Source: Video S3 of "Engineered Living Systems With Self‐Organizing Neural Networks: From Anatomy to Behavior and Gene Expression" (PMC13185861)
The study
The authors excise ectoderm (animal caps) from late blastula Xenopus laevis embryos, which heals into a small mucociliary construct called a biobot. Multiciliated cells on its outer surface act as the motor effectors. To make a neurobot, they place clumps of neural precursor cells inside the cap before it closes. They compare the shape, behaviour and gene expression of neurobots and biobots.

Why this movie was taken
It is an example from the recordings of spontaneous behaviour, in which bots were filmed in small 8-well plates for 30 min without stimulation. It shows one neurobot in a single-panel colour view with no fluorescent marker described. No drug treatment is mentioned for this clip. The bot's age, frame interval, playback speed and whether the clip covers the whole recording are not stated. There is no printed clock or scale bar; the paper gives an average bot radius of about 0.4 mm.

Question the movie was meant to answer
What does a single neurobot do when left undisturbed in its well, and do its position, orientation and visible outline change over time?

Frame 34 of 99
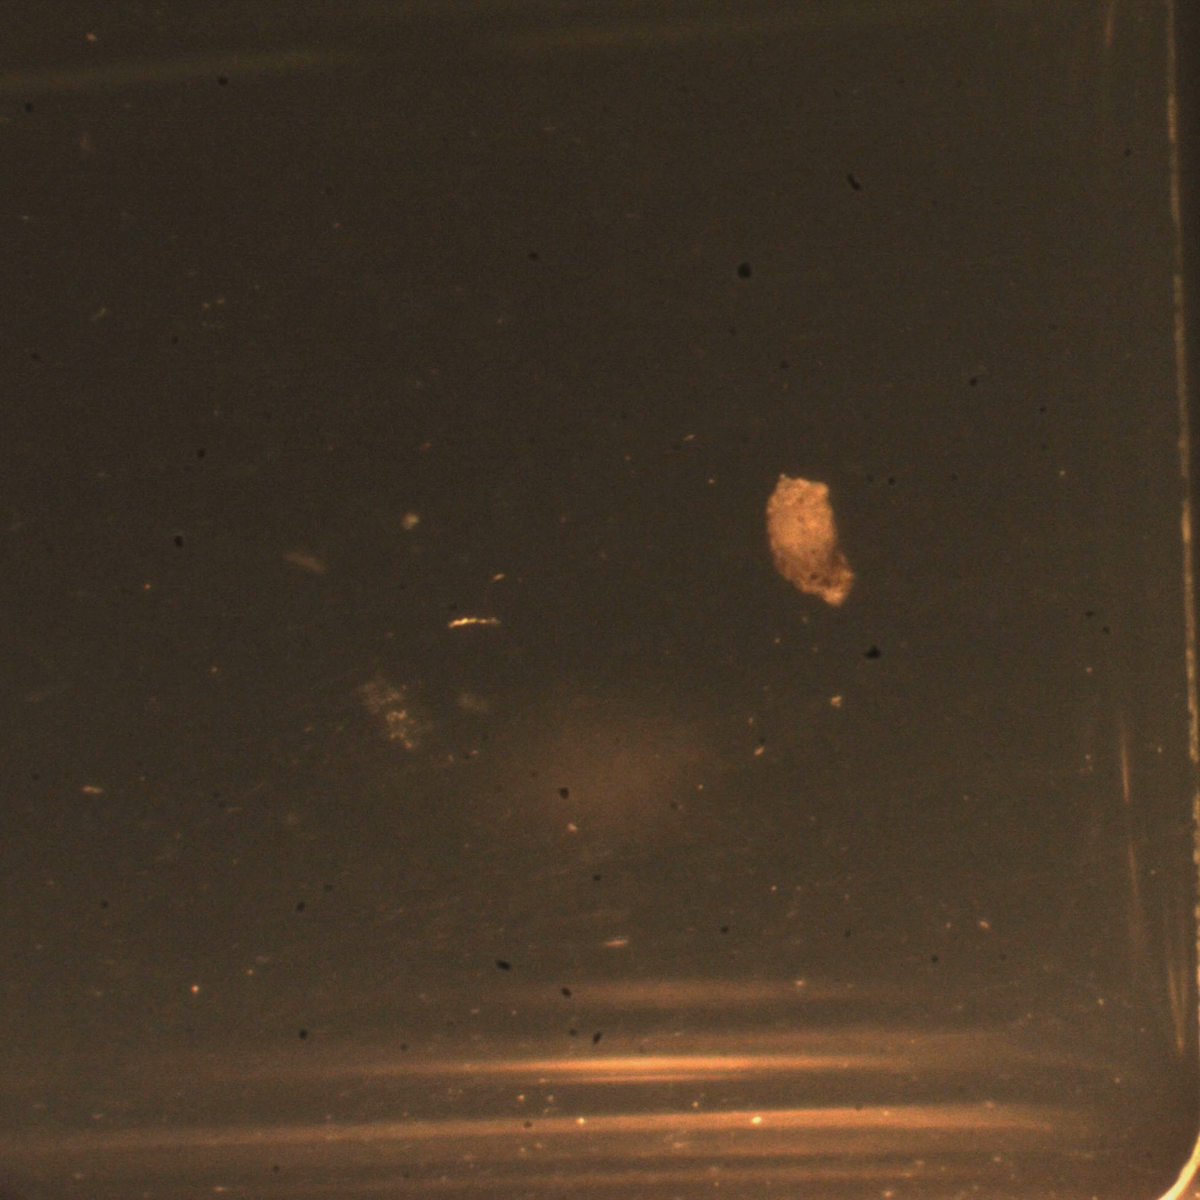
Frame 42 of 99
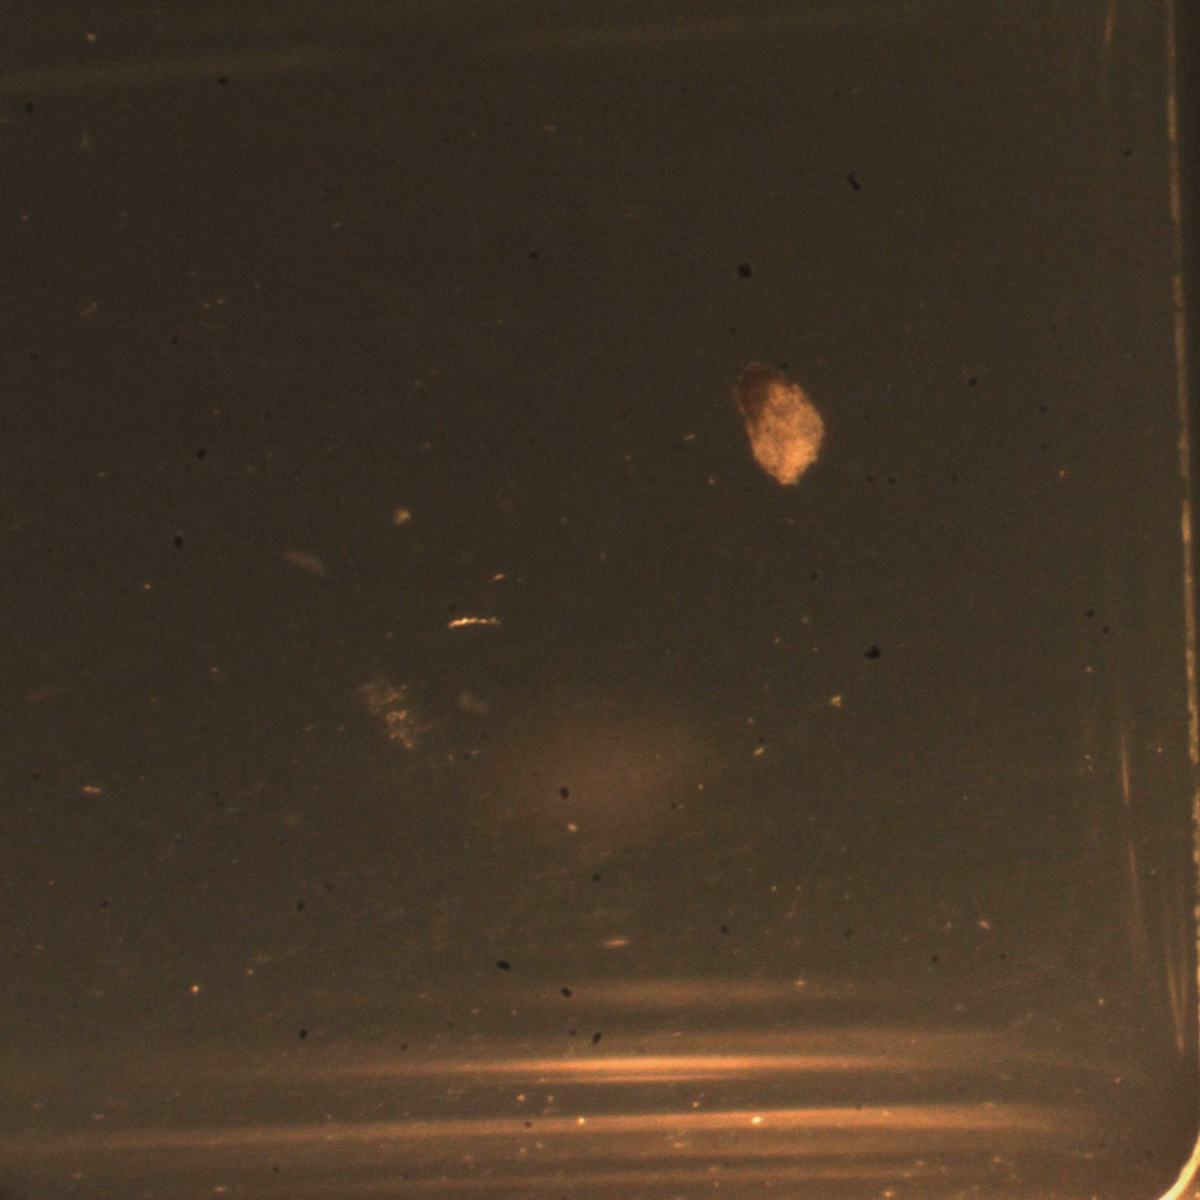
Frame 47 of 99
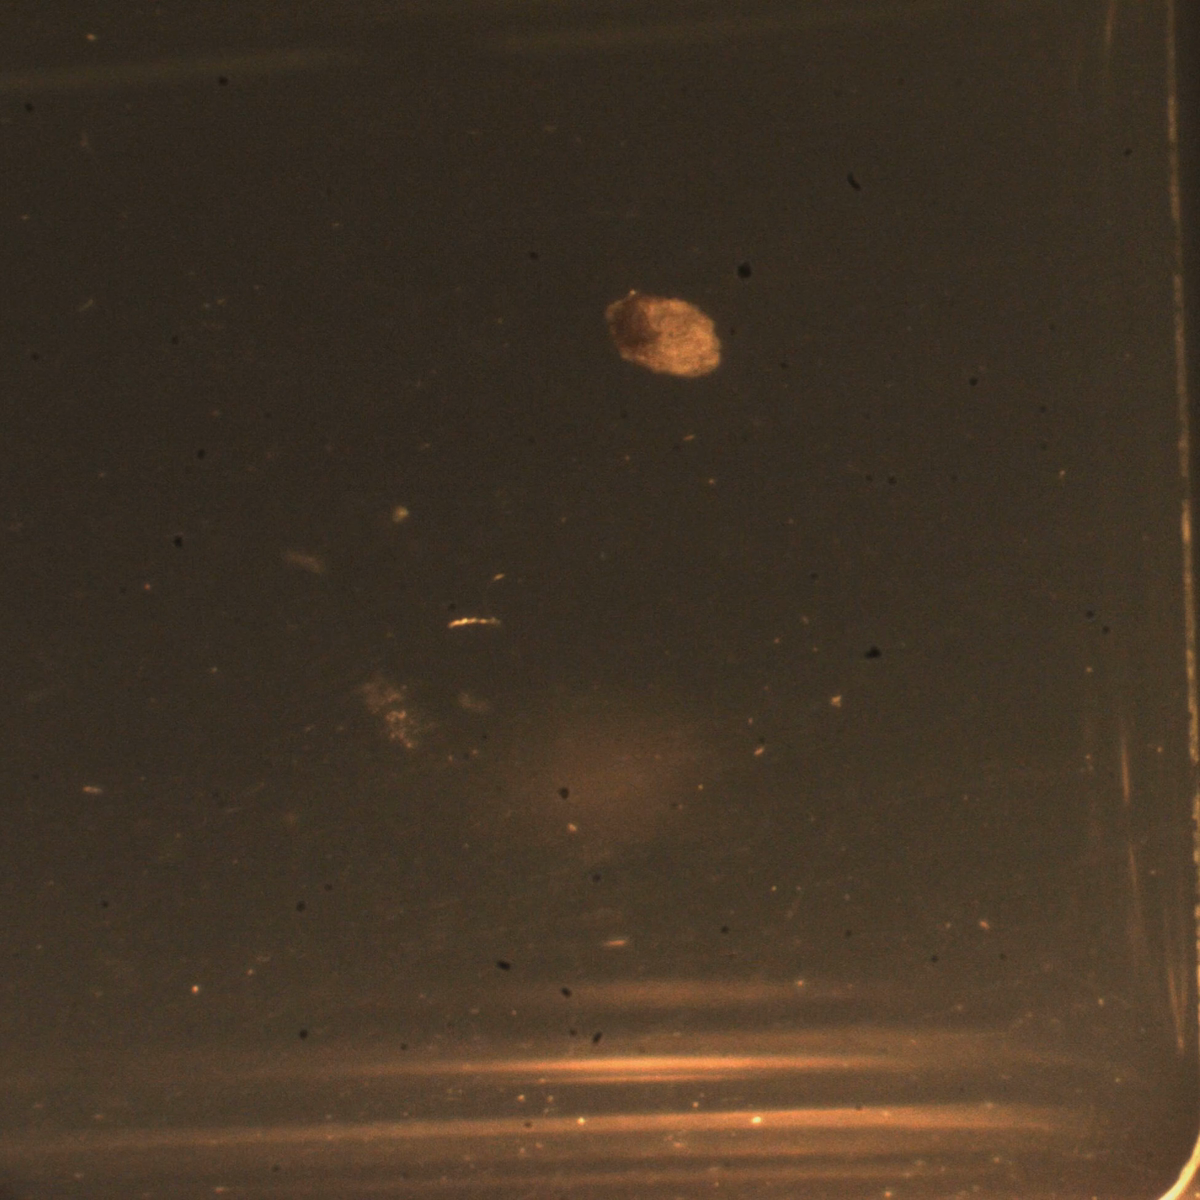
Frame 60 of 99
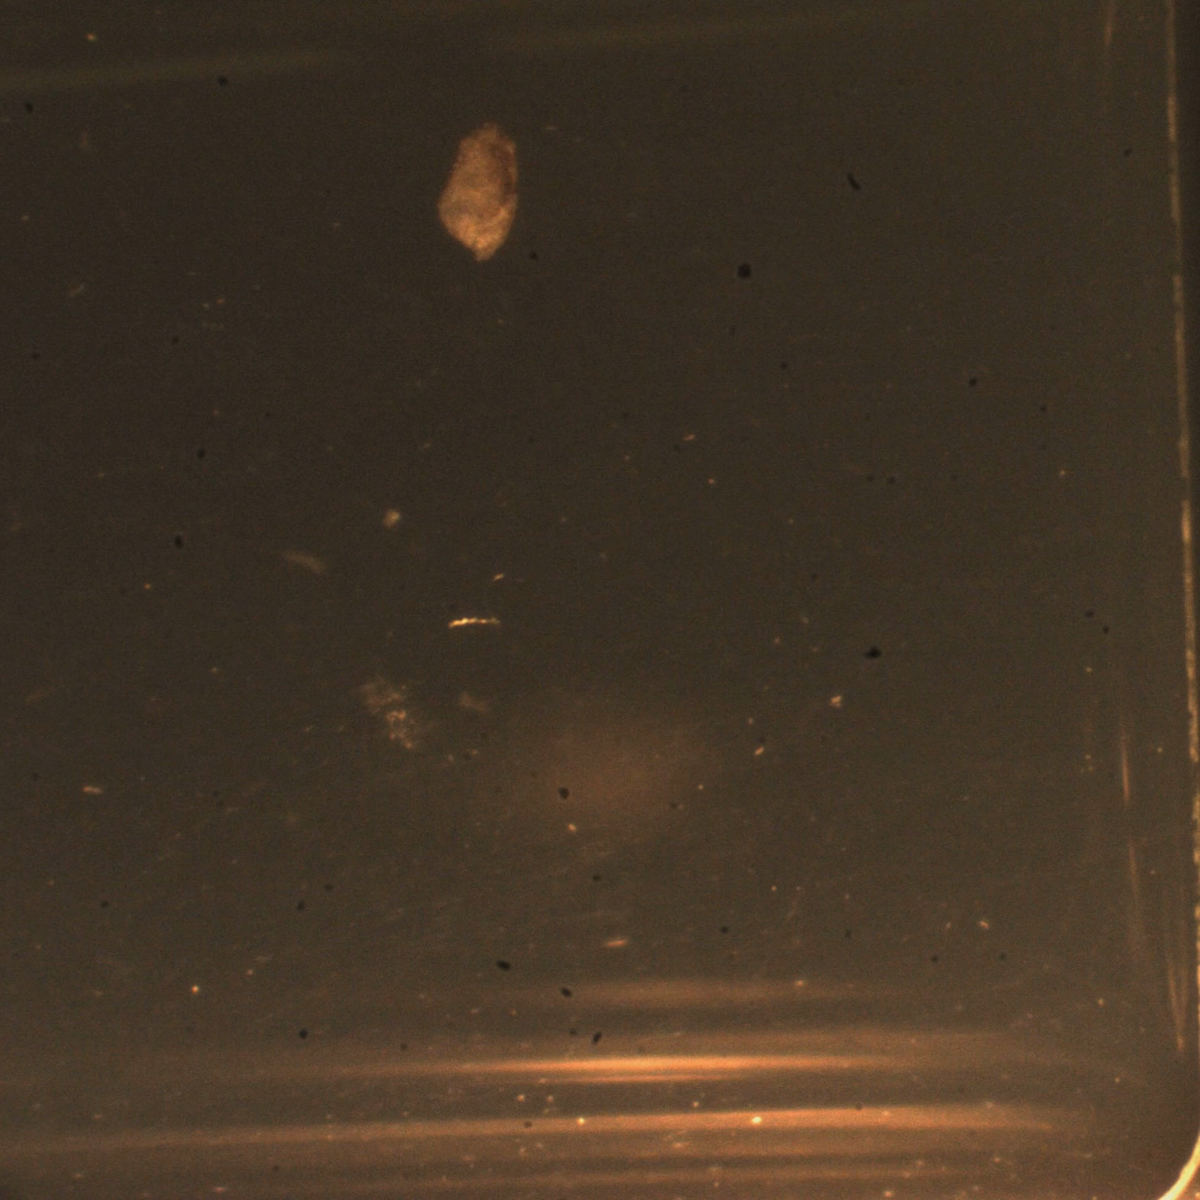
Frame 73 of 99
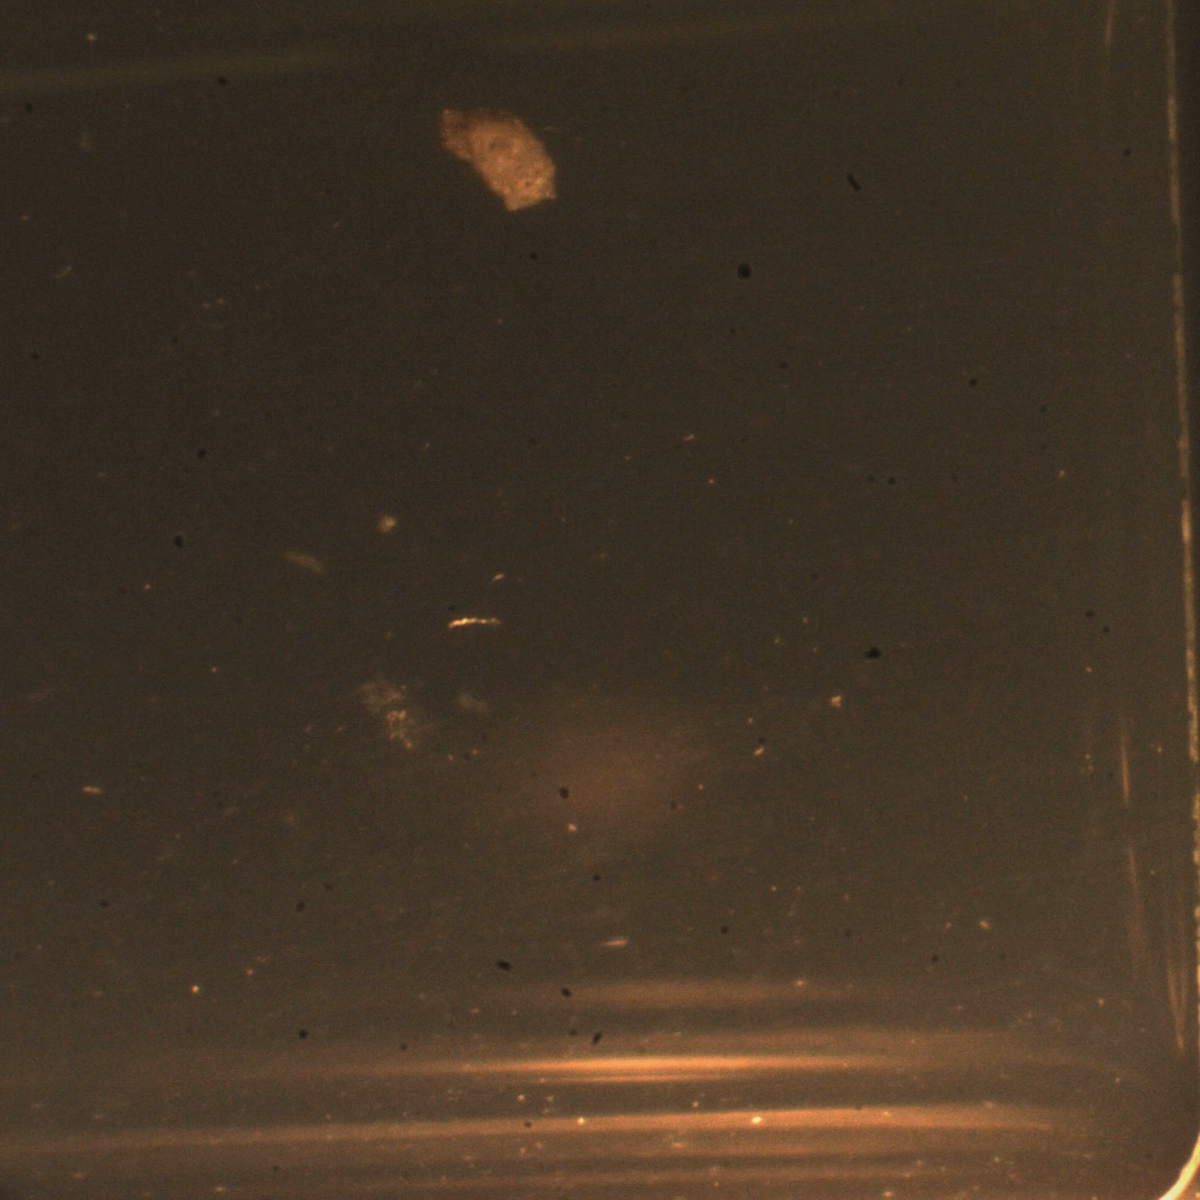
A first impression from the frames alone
Turn reversals come at nearly even spacing, as if set by a slow body cycle. Frames: the turn sense reverses near frames 33, 51, 67 and 83, so three successive half-cycles last about 18, 16 and 16 frames. The notes record each reversal but treat the sequence as irregular runs, curves and pivots. Neither well walls nor specks are placed to time four such events. Inference: one roll of an asymmetric body about its long axis per roughly 33 frames would carry a body-fixed ciliary torque round and flip the turn at even intervals without any change in beating. A slow oscillation in ciliary drive, from secretory cells or neurons, would also fit. Limits: only four reversals, no frame interval and uneven frame spacing.

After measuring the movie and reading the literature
A neurobot's turns reverse as it rolls over
One swimming cell construct made from frog embryo tissue reversed its turning direction four times at roughly even intervals, and each time its lopsided outline changed to its mirror image, as expected if the body was rolling over, although what drives the rolling was not tested.

What could not be tested comes first: no surface landmark was followed through a full roll, there is no second view, no cilia are visible, and no biobot control was available. Everything below concerns one neurobot in one movie.

The bot is elongated and lopsided, with a knob at one end. Its long axis swings clockwise, anticlockwise and back. Measured in every frame, four reversals fall at frames 31.6, 49.8, 67.2 and 82.2, giving three complete legs of 18.2, 17.4 and 14.9 frames. Frames are unevenly spaced, but an approximate correction keeps the legs at 25-31 time units. The legs turn -254, +130 and -246 degrees, a net of about -120 per cycle. The observation is confirmed, but three intervals do not make a clock, and the opening clockwise leg is longer, about 26 frames.

Does roll flip the turn? A body rolled by half a turn shows its mirror-image outline. With the knob turned up, opposite-turn phases match best as mirror images (frames 36 and 25: overlap 0.82 direct, 0.93 mirrored), and same-turn phases match directly (25 and 88: 0.92 and 0.78). Outline skew changes sign near 4 of 4 reversals. Surface texture drifts mainly one way (47 steps against 6), which bending alone would not give.

Several measurements go against a simple version. In frames 1-20 the bot turns clockwise with almost no outline asymmetry, or slightly the opposite sign, and overall sign agreement is 81-88%. In frames 4-19, 56-64 and 91-97 it turns with almost no surface flow, so it dwells on one face and then rolls, unlike the reader's steady roll. In fast flips texture matching is poor, and flow in frames 50-56 is negative unless unreliable steps are dropped. Rocking therefore remains nearly as likely as one-way rolling. Fixed ciliary torque is an inference, and cilia or neurons could still time the rolls.

The other movies cannot test the link. Of eight bots in Video S4, three tracks are readable and all look like one-way circuits, so the alternation is not universal.

The paper reports repeating motifs and 3D rotation, citing this video for rotation, and Figure 6a shows repeated arcs with opposite hooks. It does not, in the passages read, connect roll with turn direction. In mouse sperm, rolling already explains alternating turn bias. What remains new is one multicellular example, worth testing in many neurobots and biobots because it offers a source of path complexity that needs no neurons.

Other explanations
1. Left-right active bending alone: about 15%. For: bend follows turn rate (r=-0.88), and silhouettes cannot separate bending from roll. Against: notch, corner and dark patch change appearance and texture moves sideways.
2. Slow oscillation of ciliary drive with the same face up: about 7% as sole cause. Against: it does not predict mirrored outlines or lateral flow. It could still trigger rolls or set dwell times; nothing here excludes that.
3. Rocking instead of one-way rolling: about 45% given roll. For: negative flow in frames 50-56 when all steps count, and unresolved flips. Against: reliable steps mostly share one sign in both kinds of transition.
4. Walls, specks or bottom contact timing the turns: about 5%. Reversals lie in open well; debris is close only around frames 84-90, after the last reversal.
5. Segmentation, axis-flip or playback artefact: about 3%. Unwrapping is smooth, path heading reverses too, and timing correction keeps near-even intervals.
6. Even spacing by chance (separate from the cause of reversal): not excluded with 3 intervals.

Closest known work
Nearest opened: PMC4354980 (passages): mouse sperm alternate the side of a biased stroke as they roll; non-rolling asymmetric sperm circle; sparse rolling changes direction abruptly. Same geometric principle; differs in being one flagellated cell, with rolling tied to the flagellar beat. What is left as new: the same pattern in a multicellular ciliated construct, in one bot.
PMC13185861 (source, opened): motifs and 3D rotation stated, roll-turn link not reported in passages read.
PMC12467051 (opened, passages): AggreBots, long-axis rotational speed, loop-de-loop motion, shape and active-cilia placement alter motility; no roll-linked reversal in passages read.
PMC10811512 (opened, passages): Anthrobot movement types related to symmetry; no periodic turn reversal in passages read.
PMC8387022, PMC8531007, PMC8187229: abstracts only (sperm rolling; helical swimming of ciliates and model swimmers).
Searches 20-22, 29-31, 35, 39 returned no title or opening on roll-reversed turning in a multicellular ciliated biobot; coverage is open papers only.

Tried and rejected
High-threshold tracking lost the dark knob in frames 40-42, redone at a lower threshold. First float run ran out of memory. Dark specks crossing the body in frames 19-24 were considered as roll landmarks but taken to be well dust, by their match to a spot visible when the bot is elsewhere. Integrated surface flow was not used for a roll period because matching fails in fast flips. Video S4 wells 0, 3, 5, 6 rejected as aliased (median turn 104-166 degrees per sample) and well 2 not used (48 degrees). No cycle time in seconds is given, since the file frame rate was not obtained. A single steady roll per cycle, the reader's model, was rejected because of dwells without surface flow.

